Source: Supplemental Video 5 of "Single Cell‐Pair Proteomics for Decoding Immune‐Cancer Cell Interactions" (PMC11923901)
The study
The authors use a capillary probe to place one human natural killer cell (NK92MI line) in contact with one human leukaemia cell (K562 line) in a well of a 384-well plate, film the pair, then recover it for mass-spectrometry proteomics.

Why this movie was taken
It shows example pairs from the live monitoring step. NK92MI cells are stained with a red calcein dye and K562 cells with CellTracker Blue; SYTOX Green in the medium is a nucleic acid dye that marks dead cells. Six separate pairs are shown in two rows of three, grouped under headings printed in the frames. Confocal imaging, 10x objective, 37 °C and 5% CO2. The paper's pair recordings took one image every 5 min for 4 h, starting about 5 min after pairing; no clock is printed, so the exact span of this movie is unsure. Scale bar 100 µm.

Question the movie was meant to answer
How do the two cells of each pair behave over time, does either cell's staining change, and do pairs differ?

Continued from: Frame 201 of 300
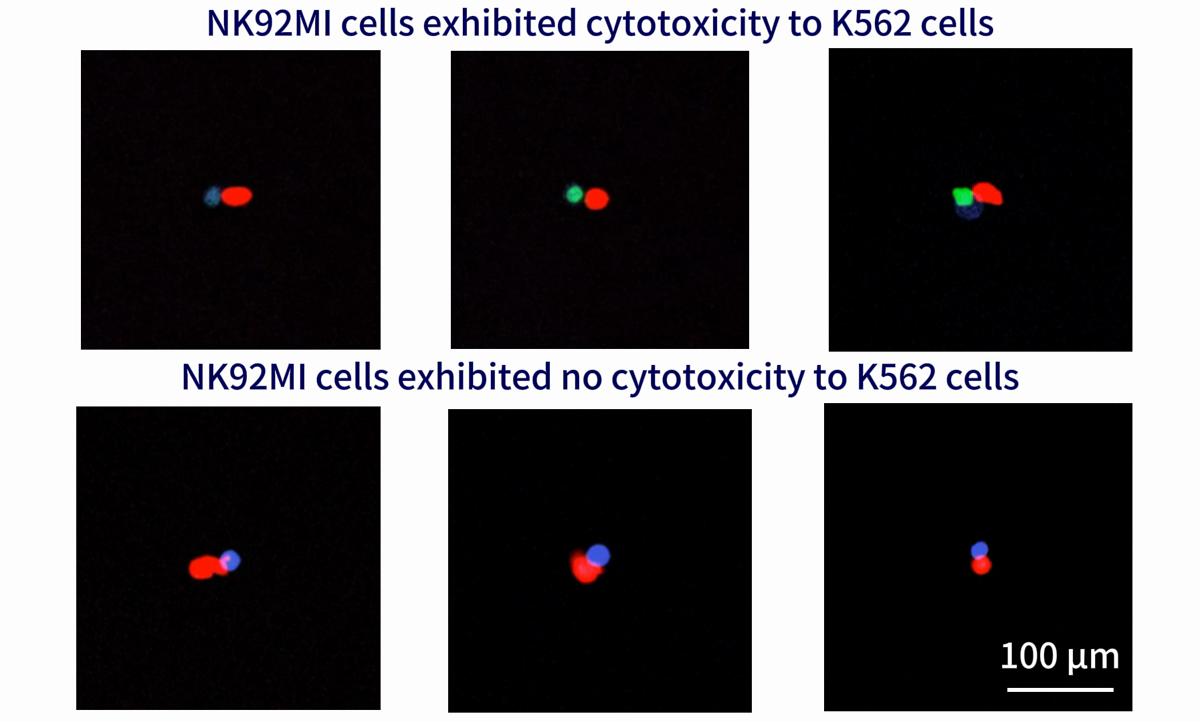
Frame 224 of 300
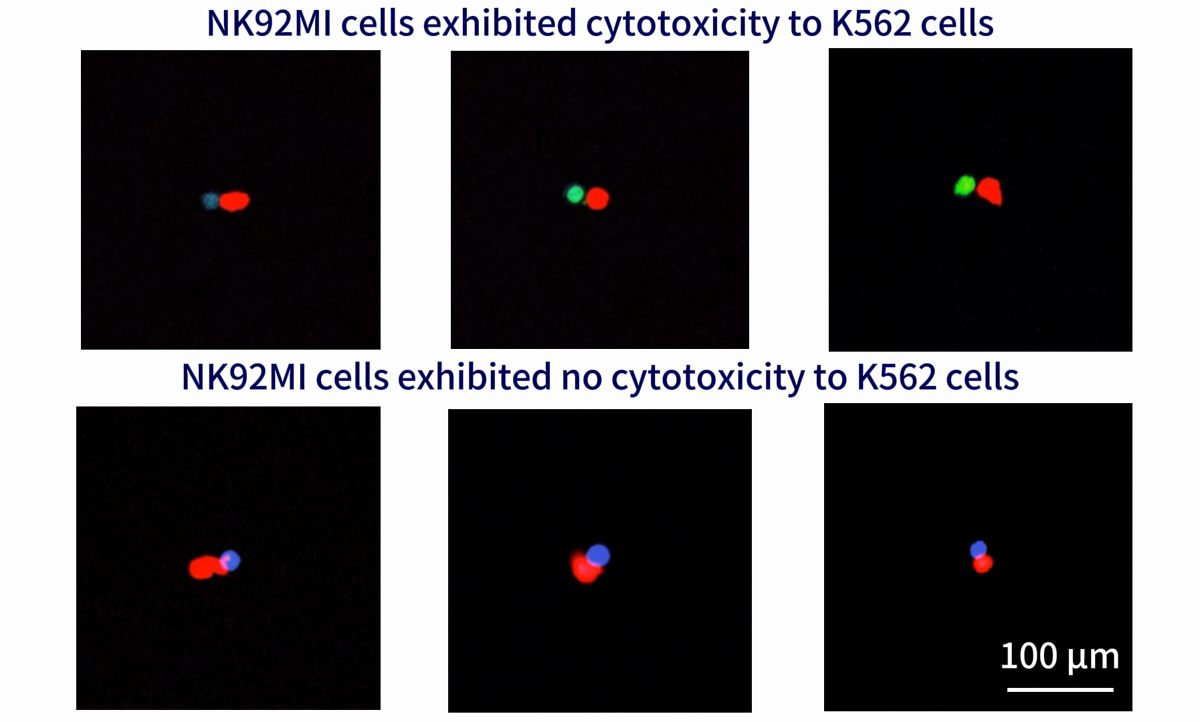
The third cytotoxic pair's K562 cell is now detectable only as a compact, smoother SYTOX-positive body that has moved about 10 µm. The faint CellTracker ghost persists at first, then drops out in one step. The last dye may have escaped through the ruptured membrane, or the remnant may have turned behind the bright body or left focus. In the same step, a narrow gap opens and the NK cell gathers into a broad body with a tapered end. It keeps its calcein, so it survives the kill. A weak calcein-channel signal now lies over the corpse; it could be adhering NK material or merely spill-over from the intense SYTOX. The gap fits release of the dead target, but passive movement of the corpse could produce it too.

The second target stays SYTOX-positive beside its intact, now rounder NK cell. The first pair shifts a few micrometres while its dim target still lacks strong SYTOX signal, because this replay of the second pair has not reached that step.

All three non-cytotoxic targets keep CellTracker and contact; only the third pair pivots slightly. Prolonged contact there still causes no detectable membrane failure.

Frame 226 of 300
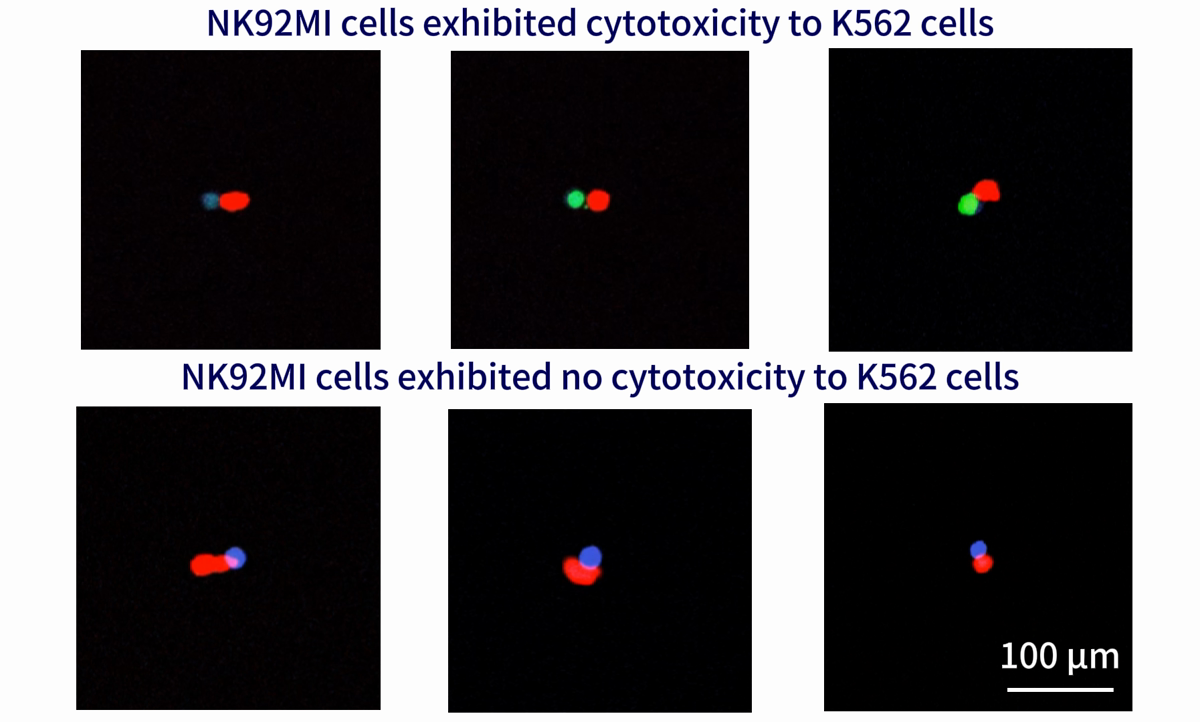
The third cytotoxic pair's dead K562 cell comes back against its killer. The SYTOX-positive body swings about 15-20 µm around the NK cell and closes the gap, while the NK cell, still holding calcein, barely moves and draws in its tapered end. The earlier gap was therefore not lasting release. A corpse cannot crawl, so NK pulling through residual adhesion or passive drift probably moved it. A faint CellTracker remnant reappears at its edge, so the ghost had been hidden or out of focus and some dye still stays with the corpse.

The second pair's dead target shifts about 5 µm but stays slightly apart from its intact NK cell. The first pair shows no new image.

Among the non-cytotoxic pairs, the first NK cell stretches a neck toward its target, and the second spreads into a crescent cupping its target as both shift. The third is unchanged. All three targets keep CellTracker without SYTOX, so even broad, actively remodelled contact brings no detectable membrane failure.

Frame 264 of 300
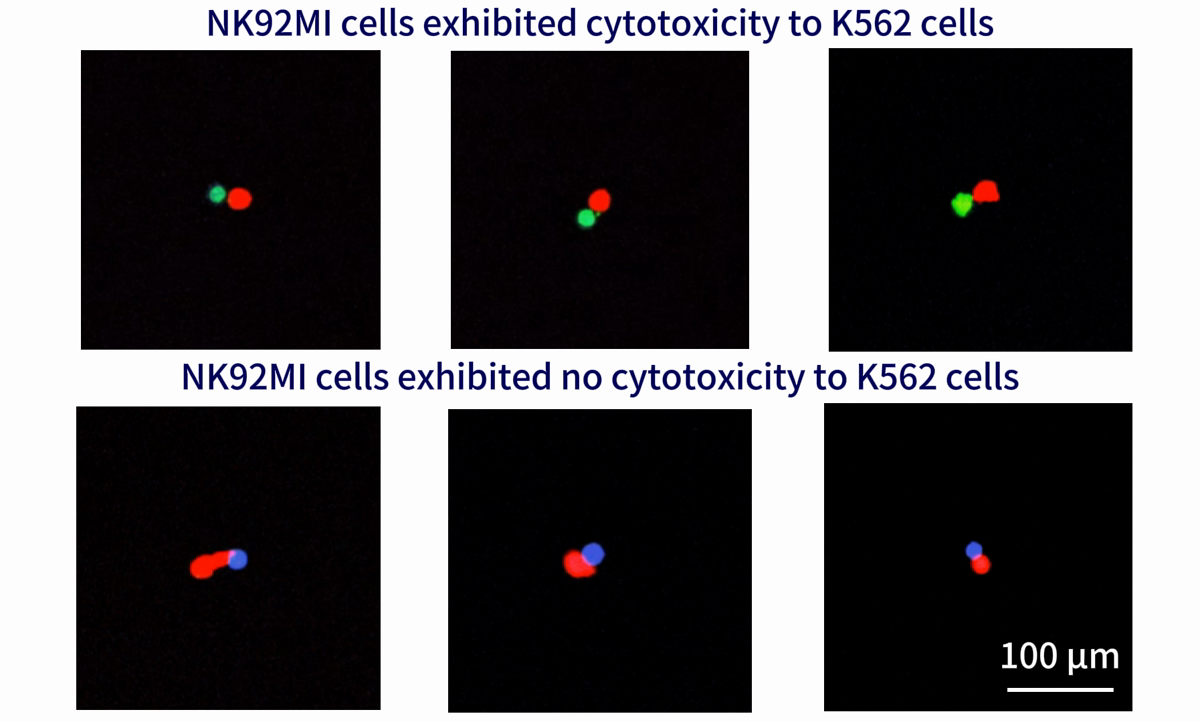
The second pair's dead K562 cell is probably still tethered to its killer, despite the narrow gap between them. The SYTOX-positive corpse swings roughly 20 µm around the NK cell in two steps of about 10 µm, keeping nearly the same spacing while the NK cell moves under 2 µm. A tiny SYTOX-positive speck stays in the gap between them, so it probably contains nucleic acid shed by the target. Sticky debris or a thin membrane strand could hold the cells, although 10x cannot resolve a strand and drift could also turn the corpse. Complete release is therefore less likely.

The first pair's target gains SYTOX, then its NK cell rounds and a gap opens, replaying the second pair's earlier death from the same recording.

In the third, the corpse stays put, then shifts outward about 6 µm and becomes ragged, with its CellTracker remnant no longer visible; it may be breaking down or have rotated. Both killers keep calcein.

Among the non-cytotoxic pairs, the first NK cell thins its neck yet holds on, the second draws its crescent into a compact body and the third pivots slightly. Their targets remain SYTOX-negative.

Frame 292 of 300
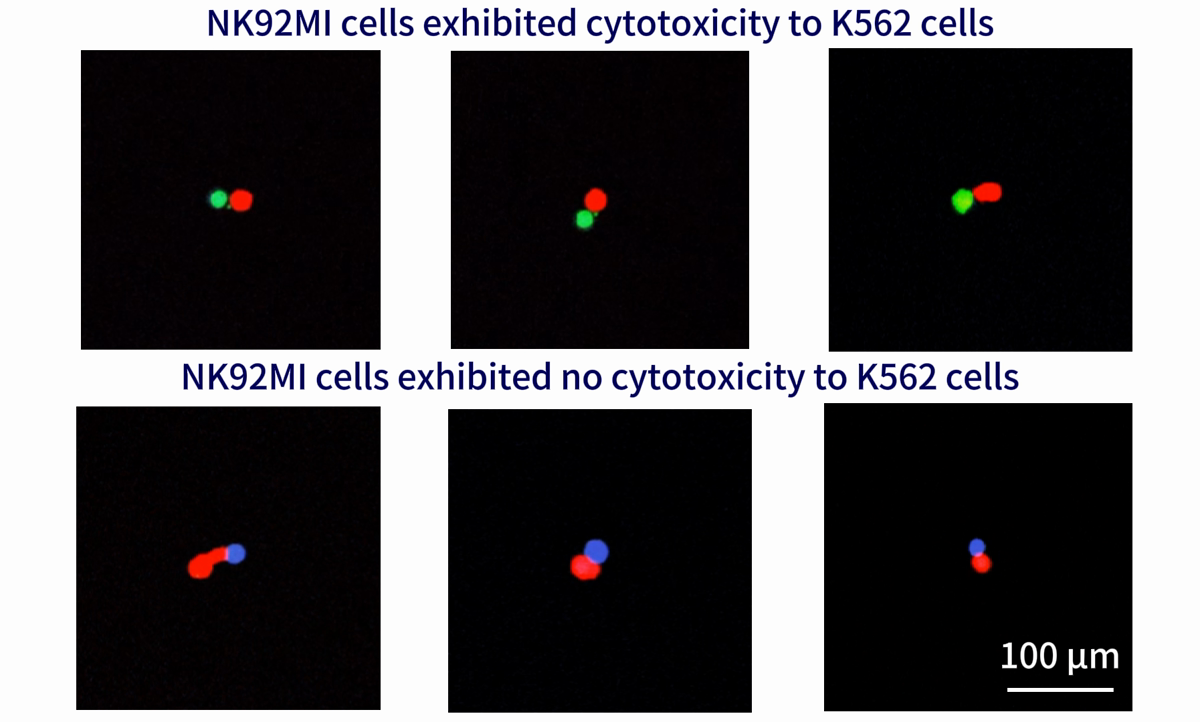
The second pair's killer and corpse behave as though physically linked, strengthening the tether idea. The dead K562 cell first swings back roughly 10 µm around its NK cell, then forward again by a similar distance and slightly past its starting position, while the gap barely changes and the tiny SYTOX-positive speck stays between them. Free drift would be expected to vary the spacing, so a membrane strand or trapped debris probably holds them; fluid motion or NK movement could supply the force. The first pair swings a few micrometres and now shows the same small speck in its gap, as the slower replay should.

In the third, the NK cell elongates late from a domed body, still calcein-positive, so it remains active after killing. Its corpse regains a smoother outline, so rotation or focus explains the earlier raggedness better than progressive breakdown.

Among the non-cytotoxic pairs, the first NK cell bends its neck as its target shifts and their overlap narrows, the second compacts further, and the third pivots slightly. All stay attached to CellTracker-positive, SYTOX-negative targets.

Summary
An NK cell kills by adhering to a target and delivering perforin and granzymes through a synapse, which this movie cannot resolve. All pairs begin in contact with both partners intact (frame 1). The first cytotoxic pair is the second shown again about 1.3 times more slowly, down to the same background noise, so there are five encounters and two kills. NK cells reshape, and most pairs shift or turn, before any target shows damage (frames 39-64). In the second pair, K562 CellTracker weakens from frame 76 to about half its displayed brightness by 151, then nearly levels off; SYTOX is suspected by 114-151 and clear by 201. The third pair's large target probably swells from about 26 to 28-29 µm by frame 176 and turns grainy, then between two successive images loses most CellTracker and gains SYTOX (by 201). Both killers keep calcein and stay beside their corpses through 292. The three non-cytotoxic pairs keep contact and reshape, while their targets stay CellTracker-positive and SYTOX-negative. Panels hold each image for different, irregular spans, so unchanged stretches need not mean still cells, and frames cannot be converted to minutes or compared closely between pairs.

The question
The movie answers this partly. The pairs clearly differ. Killed K562 cells lose CellTracker, partly in the second pair (frames 76-201) and almost wholly in the third (176-264), and gain SYTOX; non-cytotoxic targets keep CellTracker without SYTOX (frames 1-292), although their signal sits near the display ceiling and a small loss would be hidden. NK cells keep calcein throughout. Cells in both groups stay close, shift and change shape, so contact and NK reshaping do not predict the outcome. Failure to kill after contact is common: in one microwell study only about 40% of NK cells touching targets were cytotoxic (PMC2980494). The movie does not show why pairs differ, and absence of SYTOX by the end cannot exclude sublethal injury or later death.

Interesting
1. One target fails gradually and the other abruptly. In other NK-target pairs, slow kills showed partial, then continuing dye loss and often blebbing, whereas fast ones swelled and burst (PMC2980494). The third target's probable swelling before rupture fits the fast type. This could reflect granzyme-driven apoptosis with late leakage versus rapid perforin lysis. Confidence is high that the courses differ, moderate for swelling because focus may contribute, low on mechanism. Caspase and calcium reporters, with granzyme or perforin inhibition, in many pairs would test it.

2. The second pair's corpse swings forward, back and forward again around its killer at a nearly constant gap, with a tiny SYTOX-positive speck between them (frames 226-292). A membrane strand or sticky nucleic-acid debris could delay NK release and serial killing. Confidence is moderate for linkage, low for its nature. High-magnification membrane imaging, gentle flow and DNase would test it.

3. NK cells in harmless contacts remodel substantially, from a drawn-out neck to a crescent around the target. They may adhere without degranulating, or the targets may resist attack. Confidence is high for reshaping, low for cause. Live imaging of granules and surface CD107a, perforin-sensitivity tests and re-pairing with fresh targets would separate these.

